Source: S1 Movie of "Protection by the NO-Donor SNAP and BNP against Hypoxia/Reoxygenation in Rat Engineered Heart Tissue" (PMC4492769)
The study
The authors cast unpurified neonatal rat heart cells in fibrin to make engineered heart tissues (EHTs), strips held between two flexible silicone posts. They expose spontaneously beating EHTs, 15-22 days old, to low oxygen and then restored oxygen, and test how medium and candidate protective compounds affect contraction.

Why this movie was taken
It illustrates the basic protocol, captioned as baseline, hypoxia and reoxygenation. The text cites it with the group kept in 24 h conditioned medium, apparently without added compound. Baseline and reoxygenation gas is 40% O2; hypoxia is 93% N2, 7% CO2 (180 min, then 120 min reoxygenation). View is from above through the incubator's glass roof, greyscale CCD camera with LED light, 37°C; no fluorescent marker. Force is calculated from post deflection. One panel; scale bar 1 mm. The clip appears to join separate recordings; their boundaries, exact time points and playback speed are not given, nor whether the same EHT is shown throughout.

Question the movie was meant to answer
Does the contractile activity of an EHT differ between baseline, hypoxia and reoxygenation, and if so how?

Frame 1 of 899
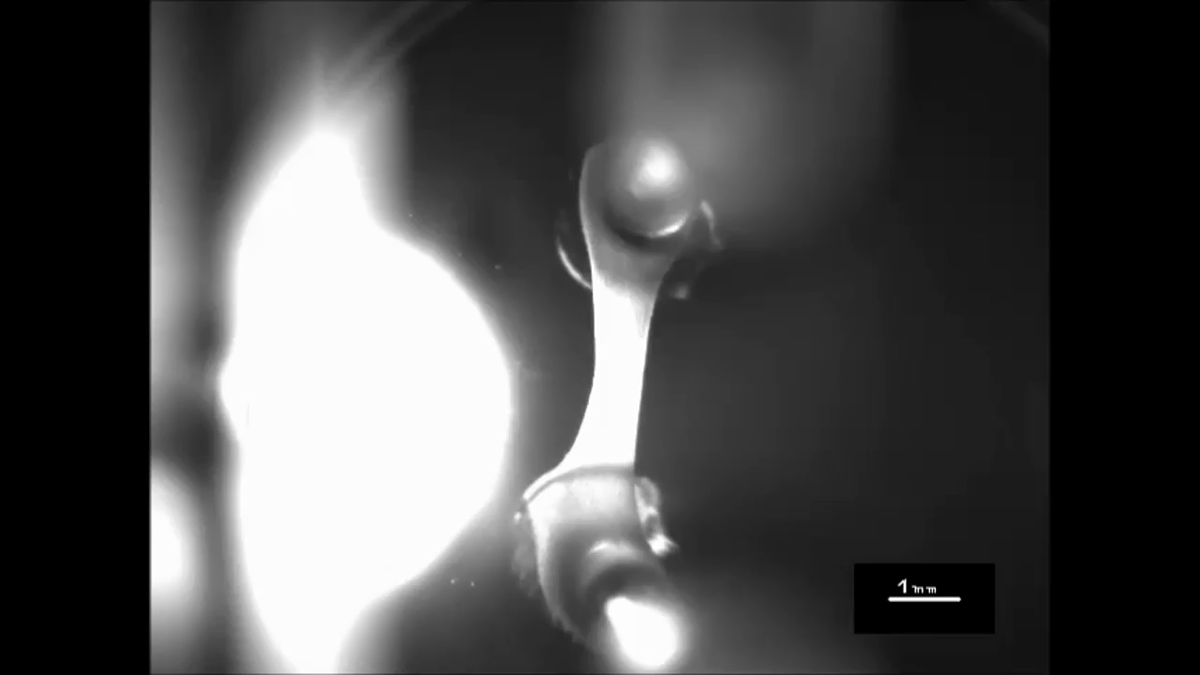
The engineered heart tissue is a miniature strip of heart muscle that neonatal rat heart cells have built by remodelling a fibrin gel. Because the cells were not purified, fibroblasts and other non-myocytes share the strip with the cardiomyocytes. Here the tissue wraps each silicone post and narrows to a dense waist roughly 0.7 mm wide, the form expected when cells compact the gel and line up along the load between two anchors.

In such tissues, spontaneously depolarising myocytes trigger an action potential that spreads through gap junctions. Calcium then enters and releases more from the sarcoplasmic reticulum, and the sarcomeres shorten together, bending the posts inward; the posts' elastic recoil re-stretches the muscle. Each cycle needs ATP for cross-bridges, calcium reuptake and ion pumping, mostly from oxidative phosphorylation. With no vessels, the strip gets oxygen only by diffusion, so withdrawing oxygen tests how far beating depends on respiration, and restoring it tests how much function survives.

The strip is intact, continuous and attached at both ends, so it can transmit force. By the caption's order this is probably baseline at 40% O2, but one still cannot show whether the muscle is contracted or relaxed, or that it is beating.

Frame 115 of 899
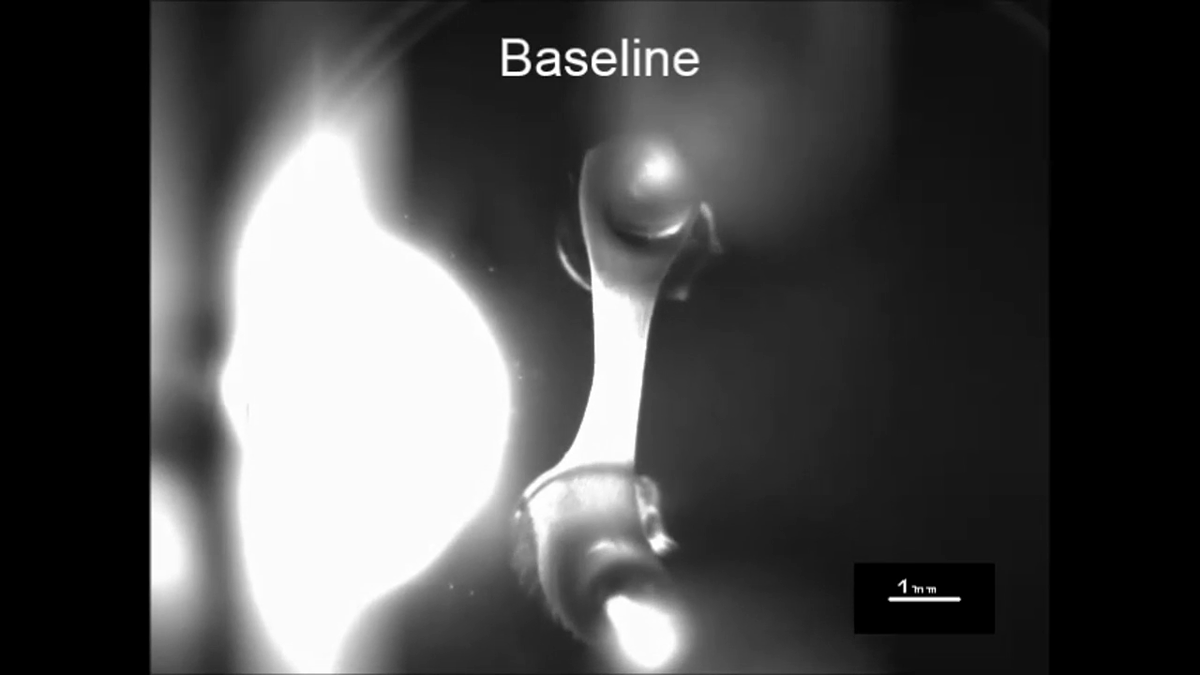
The muscle strip is beating fast and rhythmically. It is still for the first few frames, then shortens along its length and draws both posts inward; thirteen contractions follow up to now, the later ones about 8 to 9 frames apart, with the strip relaxed again at 115. The label confirms baseline, so this is the well-oxygenated reference, and the strip in frame 1 was resting before this run of beats.

The two ends approach each other by roughly 0.3 mm each, about 0.6 mm in total, while the surroundings stay put, which shows active shortening rather than drift. Such large, even beats probably need most myocytes to fire nearly together through gap junctions, led by one dominant pacemaker region. After each beat calcium must be cleared and cross-bridges must detach, both at a cost in ATP, before the bent posts can re-stretch the muscle.

The first beat after the pause is slightly the largest. As the rhythm speeds up, the strip re-lengthens a little less completely, by a few hundredths of a millimetre, as expected if each new beat starts before relaxation is quite finished. At this rate the muscle is shortened for nearly half of the time, so pumping, and with it oxygen demand, is high.

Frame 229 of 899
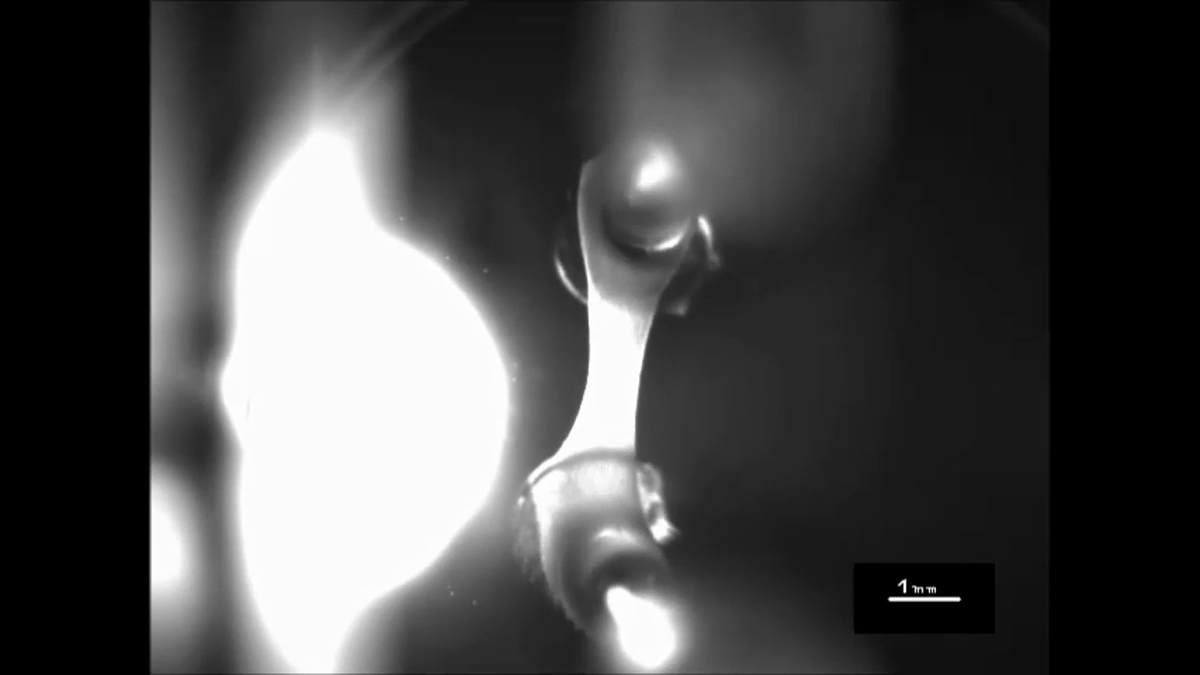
The strip keeps its fast, regular beat: about fourteen further contractions occur between 115 and 229, spaced 8 to 9.5 frames apart, and it is now in the rising phase of the latest one. Each of them shortens the strip by roughly 0.6 mm in total, with little variation between beats. That steadiness points to a stable pacemaker whose impulse reaches most of the strip every time, with no dropped or alternating beats.

Between beats the strip returns to nearly the same length, only about 0.04 mm shorter than in frame 1. A fast rhythm that leaves little time to finish relaxing explains this better than a growing contracture, because the offset is small and has almost stopped rising.

In rat EHTs of this kind, a spontaneous twitch takes about 0.16 s from early rise to late fall, and beats come in bursts of 4.4 to 4.6 per second (PMC4160570, with epinephrine present). A twitch here spans about 5 to 6 frames, so if its duration is similar, this strip beats roughly 4 times per second and the film runs close to real time. The playback speed is not given, so this stays an estimate.

The baseline label has gone, but unchanged geometry and beating give no evidence that hypoxia has begun.

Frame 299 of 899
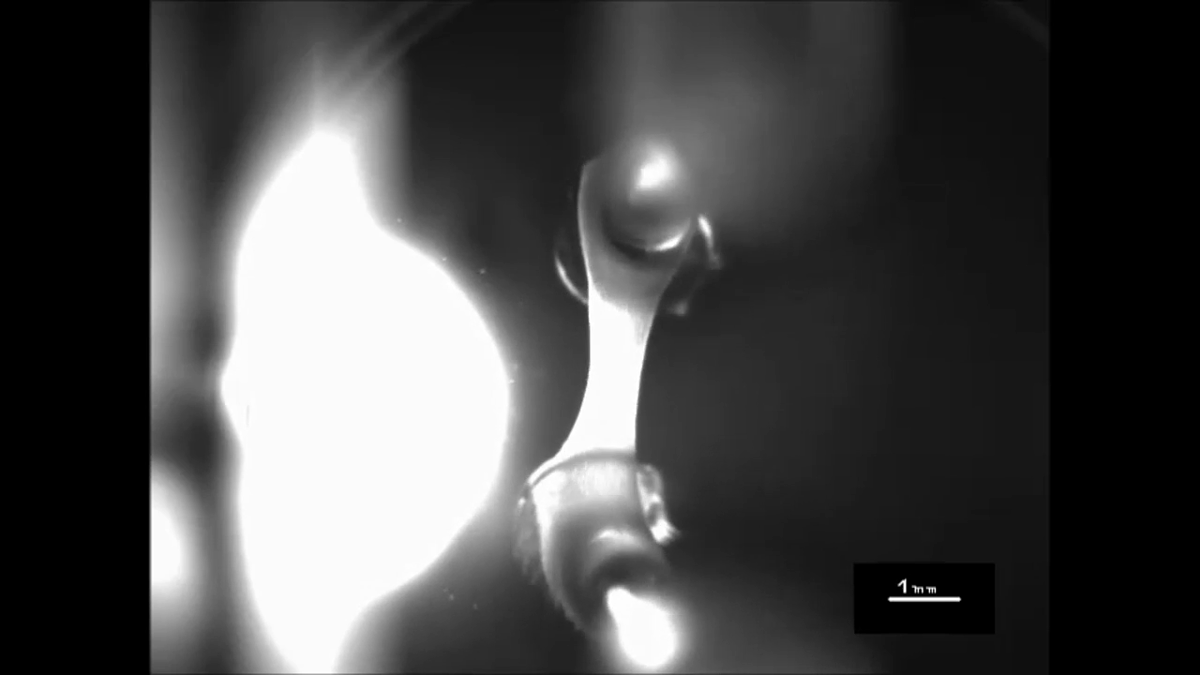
The muscle strip still contracts and relaxes at the same fast pace, starting eight further beats by 299, where it is caught rising into the latest one. Beats are now about 8.7 frames apart against about 8.4 earlier, a slight slowing within the ordinary variation of a spontaneous pacemaker. Peak shortening stays near 0.6 mm, at most about 5% below the early beats, so force is essentially maintained through some 35 contractions. The smaller shortening at 229 and 299 is simply an early phase of a normal beat.

Relaxation also keeps pace: the strip returns between beats to within about 0.05 mm of its length in frame 1. Its myocytes are therefore probably clearing calcium and detaching cross-bridges before each new activation, as adequately oxygenated muscle should. No label shows now, but nothing suggests energy failure.

In other work, rat EHTs beat in bursts of 8 to 10 s separated by quiet periods of 30 to 40 s (PMC4160570). The quiet first frames followed by sustained beating could be the start of such a burst. If so, continuous beating here does not show that the tissue never pauses when oxygen is plentiful.

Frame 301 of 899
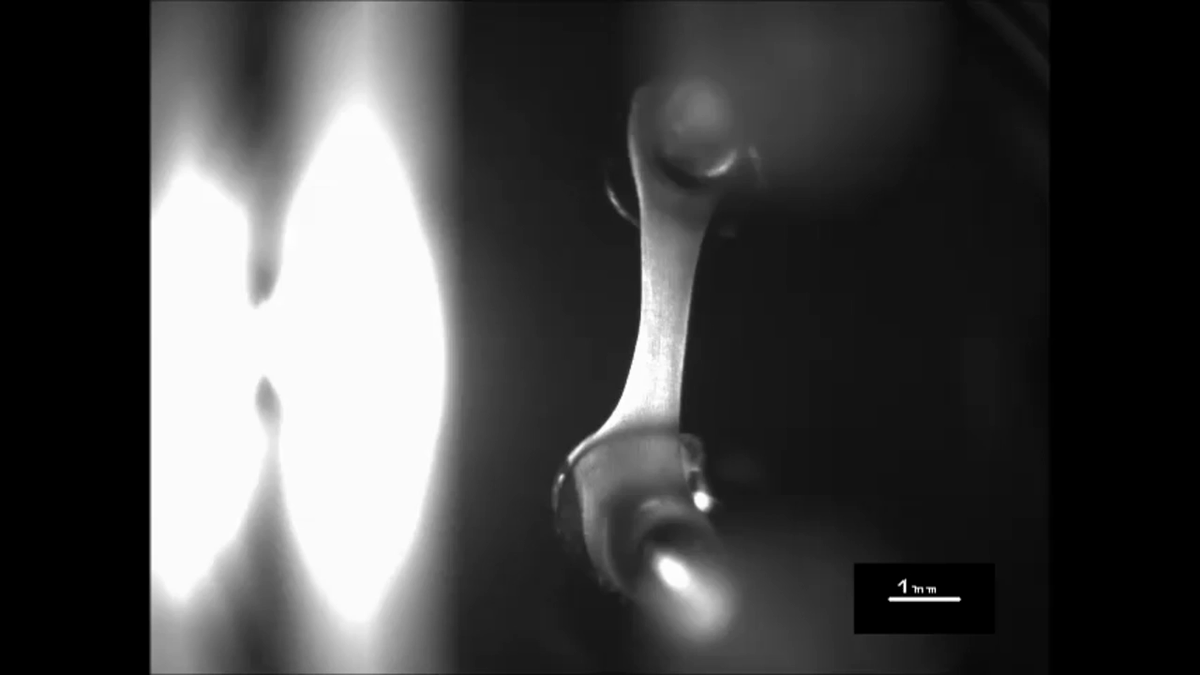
The muscle strip is now seen in a new recording, probably the hypoxia segment by the caption's order, although no label confirms the gas. The whole view and lighting switch between two consecutive frames, so the jump in tissue position is an edit and not a contraction. The same flared attachment and curled tissue margins around the posts suggest that this is the same EHT, still intact and anchored.

The strip spans visibly more distance between its posts than in the shortened state at 299, and its waist looks narrower, which fits relaxed muscle held out by post recoil. Dimmer illumination may exaggerate the slimness, and a changed viewpoint prevents a fair comparison of resting length across the cut.

If oxygen is already low, the myocytes at least show no obvious sustained shortening of the kind rigor would produce. Whether they have stopped beating, or were simply caught between beats, needs later frames.

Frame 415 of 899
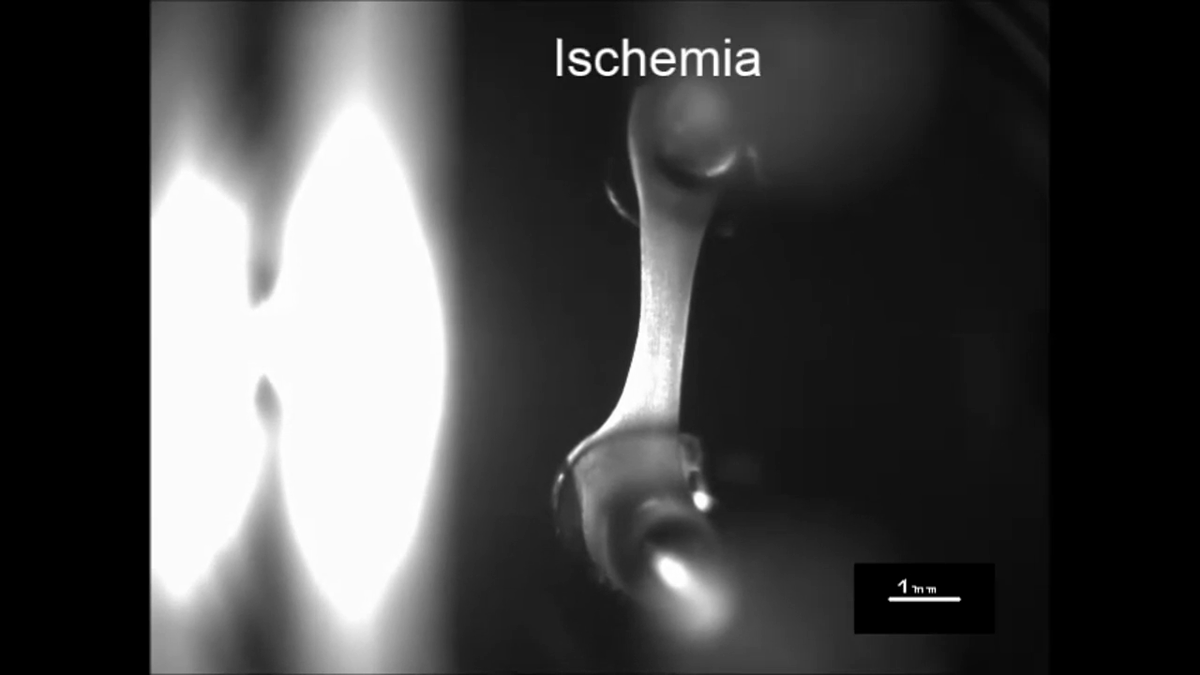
The muscle strip is held in its long, relaxed state under low oxygen and does not beat at all from frame 301 to now. The label confirms the ischemia phase. The ends come together by no more than about 0.01 mm, under 2% of a baseline twitch, over a stretch in which the baseline rhythm would have fitted about thirteen beats.

In other rat EHTs, contractile force falls during hypoxia (PMC7565486). Loss of respiration lowers ATP and raises phosphate and acidity, which weakens cross-bridges, while opening of ATP-sensitive potassium channels suppresses excitability. Either could act here; stillness alone cannot separate failed pacemaking or conduction from failed force generation.

A normal pause is a further possibility. Well-oxygenated rat EHTs can stay quiet for 30 to 40 s between bursts (PMC4160570), probably longer than this clip, so the timing fits arrest by hypoxia without proving it.

The strip does not progressively shorten, arguing against developing rigor or calcium contracture, so enough ATP, perhaps glycolytic, probably remains to keep cross-bridges detached. The intact anchorage also rules out visible rupture as the reason for silence. Whether the myocytes are reversibly quiet or dying depends on reoxygenation.

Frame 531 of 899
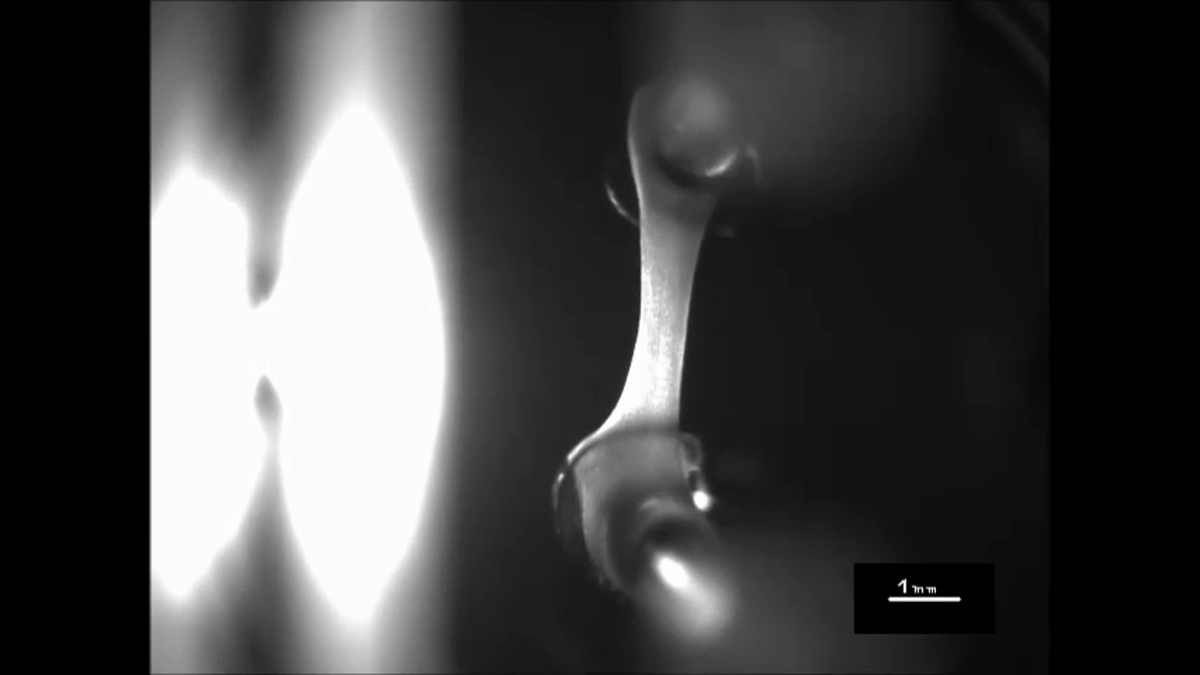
The muscle strip remains mechanically silent: its ends do not move toward each other beyond about 0.01 mm at any time since frame 301. The baseline rhythm would have produced about 27 beats by now, and a twitch spans enough frames that none could hide. The remaining slight jitter moves both ends the same way, so it is shaking of the view and not weak contraction. The phase label has gone, but the unchanged view suggests this is still the low-oxygen recording.

The strip also shows no slow shortening or slackening, so its resting tension looks steady; this covers only a short clip, not the whole 180 min. A rest between bursts is still not excluded.

"Ischemia" is a loose term here, because the strip has no blood flow to lose. Oxygen is withdrawn while the bath remains, so lactate, protons and potassium can probably still diffuse out. If hypoxia is the cause of the arrest, lack of respiration is thus likelier to be its origin than trapped waste, and its reversibility remains untested.

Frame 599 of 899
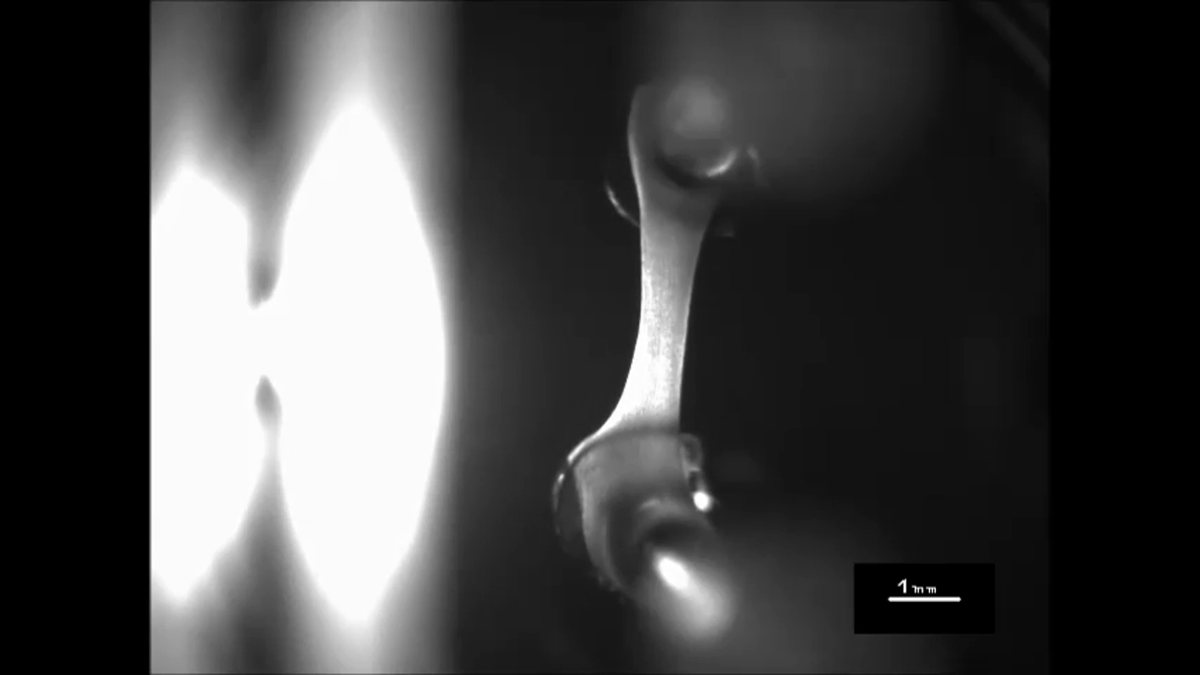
The muscle strip stays mechanically arrested and relaxed to the end of this recording. Neither end moves appreciably, so the silence has now outlasted the time taken by about 35 baseline beats. The speckled texture along the waist also holds its place, so there is no visible local twitching of the kind expected if separate groups of myocytes were still contracting out of step. This makes conduction block between still-contracting regions a less likely explanation than tissue-wide loss of pacemaking, excitability or force, although contractions too small to shift the texture would escape notice.

The resting length is also unchanged, so contracture still does not appear within this clip. A quiet, relaxed myocyte spends far less ATP on cross-bridges and calcium pumping, so the arrest could help save energy for ion balance. Stillness alone cannot show that the cells are alive; restored oxygen must test that.

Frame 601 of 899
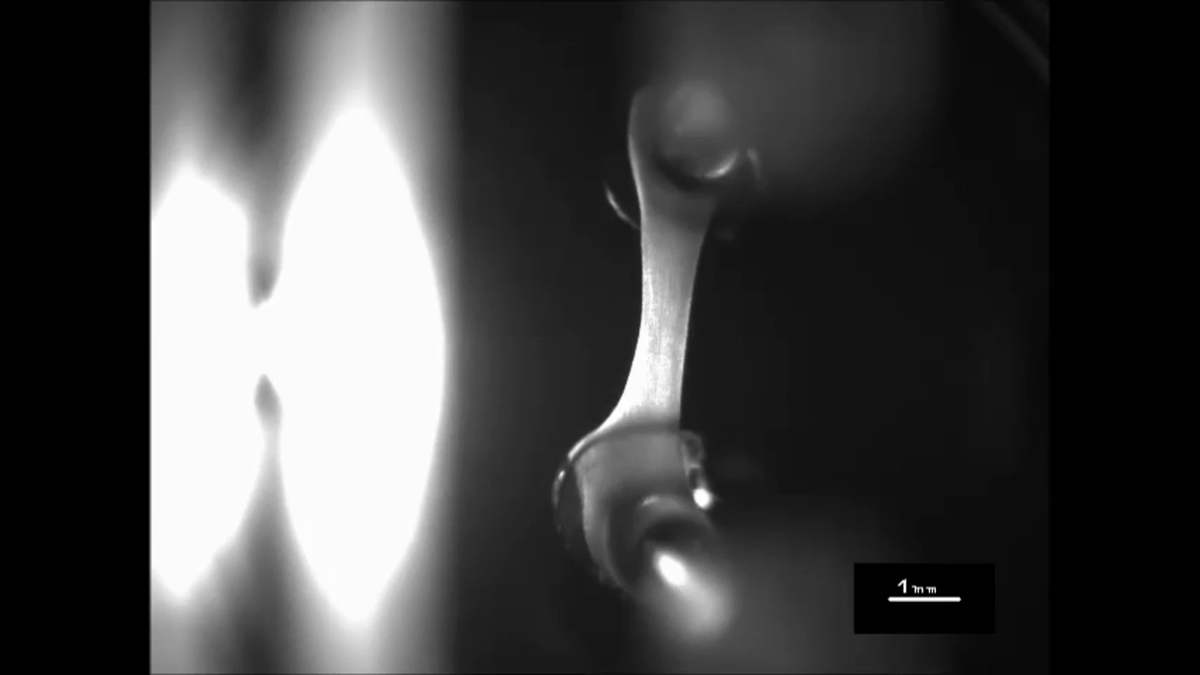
The muscle strip is still long and relaxed, and is probably now seen at the start of the reoxygenation recording. A slight step in lighting between consecutive frames suggests a cut, but no label confirms the gas or how long oxygen has been back.

The view barely changes here, so resting length can be compared more fairly than across the earlier cut. Both ends sit slightly further inward, each by roughly 0.03 to 0.04 mm, so the strip is about 0.07 mm shorter than in the last low-oxygen frame. Because the ends shift in opposite directions, a small rise in resting tension during the unfilmed interval is more likely than a simple shift of the view; a slight change in tilt, or the edge of a twitch, could also do it.

If oxygen has returned, the strip shows no marked sustained shortening. In other hearts, reoxygenation can cause hypercontracture when restored ATP drives cross-bridges in calcium-overloaded myocytes; the change here is only about a tenth of a baseline beat. Whether pacemaking and force have recovered needs later frames.

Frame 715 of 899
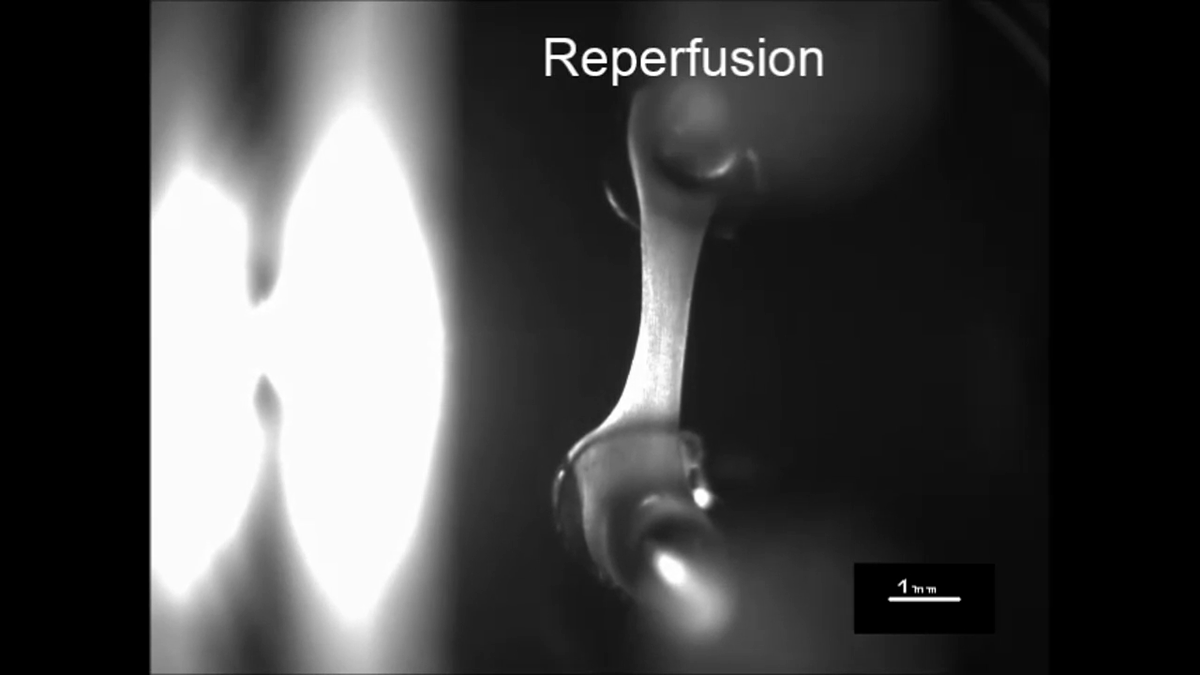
The muscle strip has not resumed beating, although the label now confirms the reoxygenation phase. From 601 to now its ends move together by no more than about 0.01 mm, where the baseline rhythm would have given about thirteen beats of 0.6 mm. Because both ends keep their slightly inward positions, the offset at 601 was not the edge of a twitch; it is a small lasting change in resting tension or in position.

The texture of the waist is steady too, so no group of myocytes is visibly twitching on its own.

Restored oxygen therefore has not yet visibly restored pumping. Respiration and ion gradients may still be recovering, or the myofilaments may be stunned, as in other reoxygenated hearts; lasting cell injury is also possible, and so is a rest between bursts. The steady length argues against marked hypercontracture during this clip. The unknown time since reoxygenation leaves recovery unresolved.

